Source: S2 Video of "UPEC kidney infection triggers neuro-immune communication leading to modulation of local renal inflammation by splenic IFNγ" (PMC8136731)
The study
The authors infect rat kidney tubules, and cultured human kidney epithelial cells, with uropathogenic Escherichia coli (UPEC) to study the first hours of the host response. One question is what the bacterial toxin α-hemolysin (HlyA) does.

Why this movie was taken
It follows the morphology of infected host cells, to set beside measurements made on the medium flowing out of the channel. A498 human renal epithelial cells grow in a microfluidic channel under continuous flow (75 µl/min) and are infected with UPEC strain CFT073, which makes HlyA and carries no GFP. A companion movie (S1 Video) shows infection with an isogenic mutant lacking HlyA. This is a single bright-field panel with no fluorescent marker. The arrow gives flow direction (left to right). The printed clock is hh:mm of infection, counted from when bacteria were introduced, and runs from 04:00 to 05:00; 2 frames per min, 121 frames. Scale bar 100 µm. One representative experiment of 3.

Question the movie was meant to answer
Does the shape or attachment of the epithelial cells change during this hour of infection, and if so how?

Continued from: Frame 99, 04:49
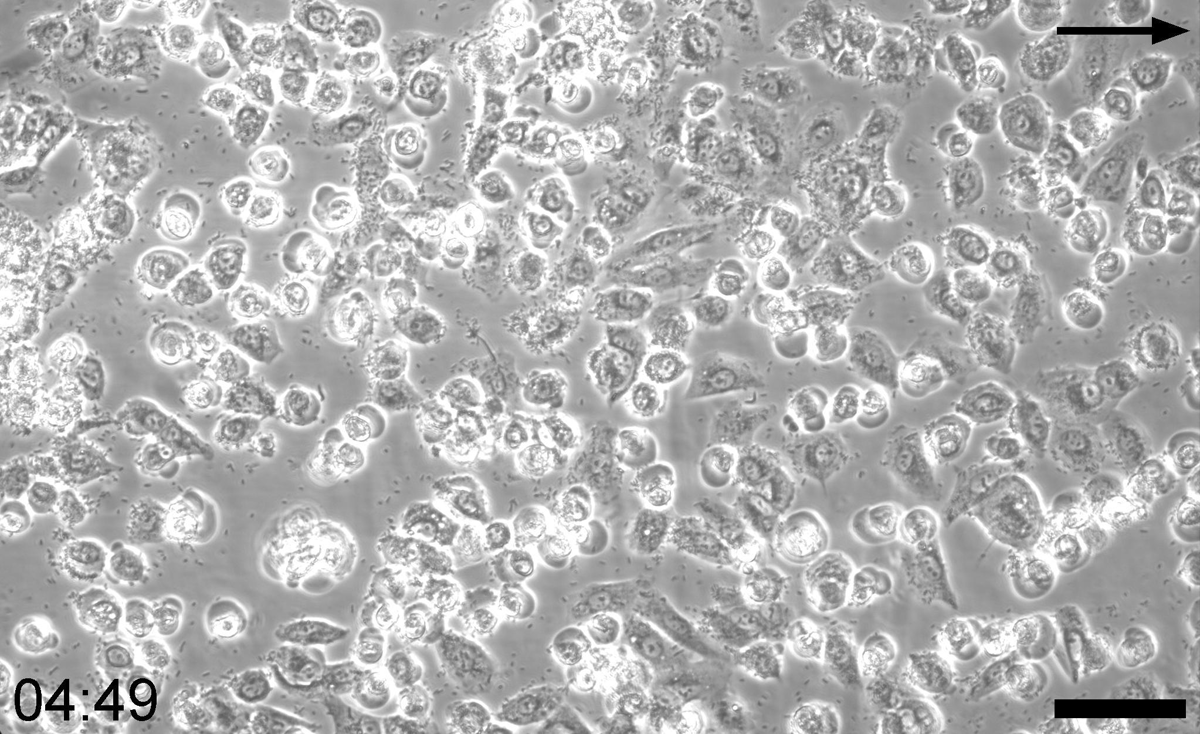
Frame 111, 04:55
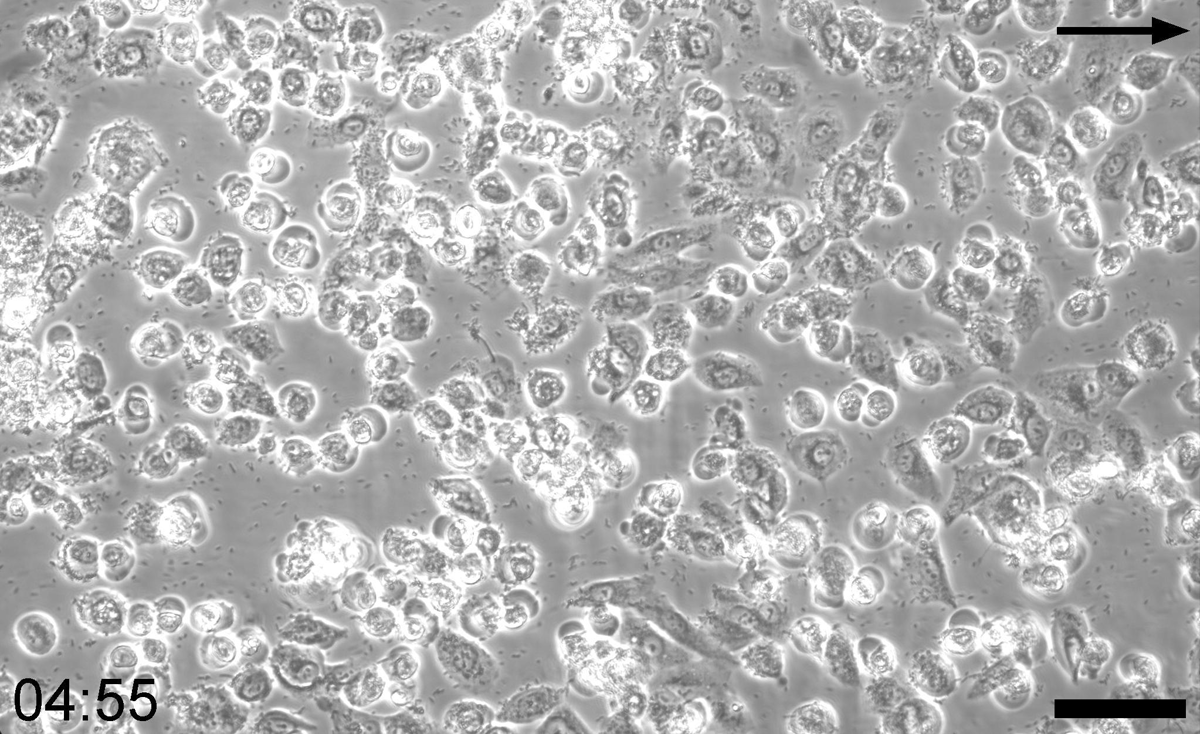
Contact between rounded groups is proving partly reversible: cells that have lost most of their grip on the floor can swing into new contacts as well as separate. A bunch at the downstream end of the lower cluster breaks from its neighbours by 04:50, wavers, and by 04:55 hangs against the central cluster. It moves mainly across the flow, so contraction through remaining tethers explains it better than drag. Farther downstream, the bridge of rounded cells beside the large polygonal cell thins and has parted by 04:55.

The clump I described as an isolated ball twists and lengthens, then touches the lower cluster again by 04:54, so that isolation was temporary. The three-cell chain unfolds and swings upstream, again supporting a tether rather than free drift.

Resistant cells continue to yield. Near the upstream, upper edge, the two-nucleus cell that had re-spread earlier loses its last stretched link to the upstream group at about 04:53 and becomes a compact, bacteria-rimmed disc. In mid-sheet, a triangular cell draws in to a shorter oval at about 04:54, while the small cell beside it, which had recovered from two bouts of blebbing, contracts again. Another triangular cell farther downstream and nearby spindle cells remain spread. Nuclei are still visible in many cells, with no mass washout.

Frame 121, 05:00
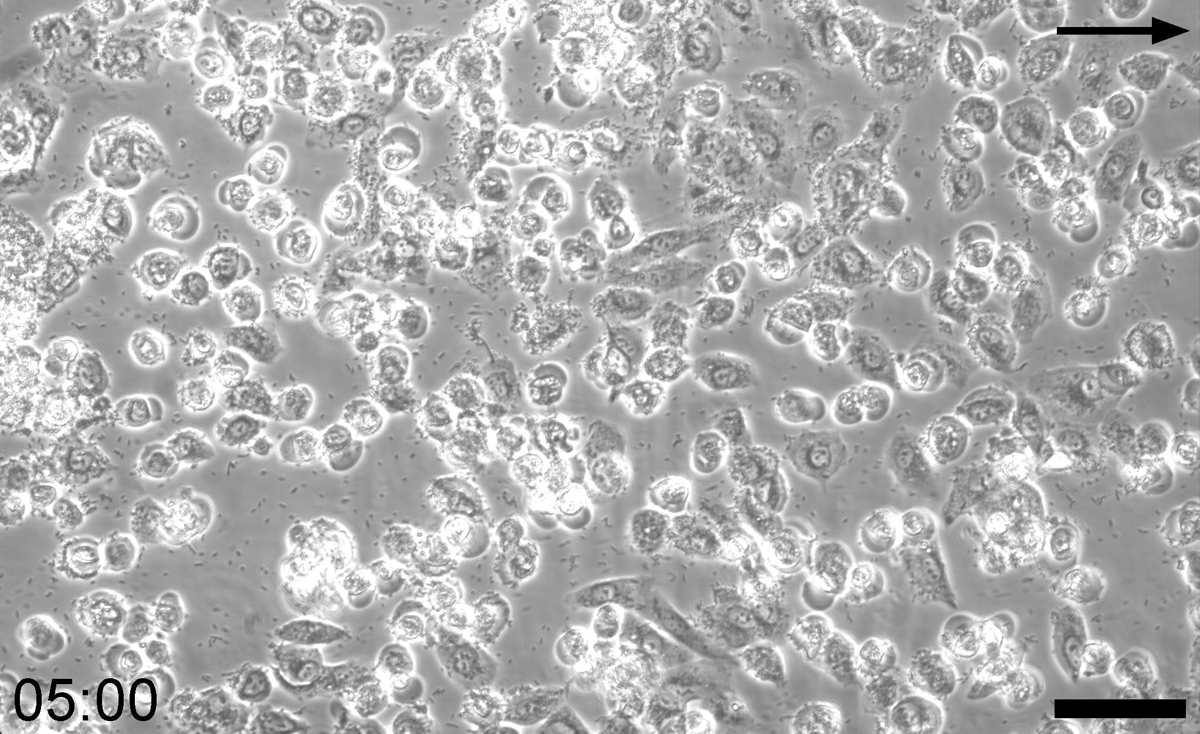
The epithelium ends the hour as rounded cells and flexible chains held at a few points rather than by broad adhesion. The three-cell chain swings about its downstream end: its free end leaves the cells upstream, hangs toward the large gap by about 04:58, and extends upstream again by 05:00. Flow alone should not bring it back, so contraction or blebbing probably reshapes it, though fluctuating flow could contribute. The crowded clump pulls away from most of the lower cluster by about 04:57 but keeps contact through small rounded cells. Upstream, a rounded cell at the free end of a short row vanishes between one view and the next at about 04:57 while its row stays put, so it was probably carried off. The cell that had re-spread earlier is now compact and blebbing. Along the upstream edge, bacteria form a dense granular mat over clustered cells, probably the product of growth there.

Some spindle and flat cells still hold, and nuclei remain visible in many cells. Over the hour, then, most cells contract, bleb and lose junctions and spread attachment, a few after temporary recovery, without mass washout or obvious mass lysis. Calcium entry through HlyA pores, activating actomyosin while weakening adhesion, could explain this. At the same hour, the companion recording with the HlyA-deficient mutant shows cells still spread beneath dense bacterial patches, which supports a role for HlyA but does not show the mechanism.

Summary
A498 cells stay flat because adhesions to the floor and junctions with neighbours balance the pull of their actin cortex. UPEC, attached despite flow, appear to upset that balance. At 04:00 the epithelium is nearly continuous, with bacteria on and between cells and a few rounded, sometimes blebbed cells. Within the first minutes cells start to retract singly or in small groups, often within a minute or so, and from about 04:10 large gaps open. By 04:19 rounding and blebbing are common, downstream too, and stretched strands link neighbours; these keep failing through 04:33, when most of the floor that will be bared is already clear. Recoil against the flow at 04:16–04:17 points to the cells' own tension rather than drag. A few cells recover for a time: one re-spreads from 04:12 to about 04:27, then contracts again by 04:33. From 04:33, tethered groups are pulled together, swing and break apart, and some rejoin. By 05:00 most cells are rounded, many blebbed, in loose clusters or alone, while a minority remain spread. Nuclei stay visible in many cells. HlyA pores admitting calcium could activate contraction and weaken adhesion, but this is inference.

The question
Yes: both shape and attachment change. Most epithelial cells go from flat polygons and spindles to compact, often blebbed bodies, lose junctions and spread contact with the floor, and leave wide bare gaps. Comparing 04:00 with 04:19 and 04:33 shows the main change; 04:49 and 05:00 show clustering and looser anchorage. Full detachment is limited: single rounded cells vanish at about 04:11 and 04:57, but there is no mass washout. The movie therefore answers the morphological question clearly and the attachment question partly, since adhesion is judged only from spreading and movement. In the companion recording at 05:00, cells infected with the HlyA-deficient mutant still form a mostly spread sheet despite dense bacterial patches, so bacterial presence alone is not enough and HlyA is probably needed. That recording lasts only a few seconds and shows one field, so it cannot show timing or mechanism. Visible nuclei do not prove intact membranes: in static culture, CFT073 raised release of the cytosolic enzyme LDH from A498 cells by 6 h (PMC8700040). Permeability would have to be measured here.

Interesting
1. Contraction is not always terminal. One broad, two-nucleus cell loses its skirt at about 04:11, regrows a lamella by about 20 µm over 13 min, contracts again by 04:33 and is a compact disc by 04:54. A mid-sheet cell recovers from two bouts of blebbing (04:28–04:33, 04:40–04:45) before contracting at about 04:54. Brief toxin pores, membrane repair or oscillating calcium could explain this. Confident of the events, tentative on cause. Test: image calcium and a membrane-impermeant dye in single cells alongside shape, with and without external calcium.

2. Visible bacterial load does not obviously predict rounding. Some bacteria-laden flat cells outlast less covered neighbours, and the mutant's dense patches leave cells spread. Soluble or vesicle-borne toxin, or differences in host sensitivity, could matter more than contact. Moderate confidence, as bacteria were not counted per cell. Test: track labelled bacteria and rounding time per cell; perfuse sterile supernatants from both strains.

3. Rounding often appears in adjacent cells, and strands precede recoil. Failure may spread mechanically, through load passed to neighbours, or by local toxin or released ATP. Tentative. Test: compare neighbour timing with chance, sever single cells by laser, and add apyrase.

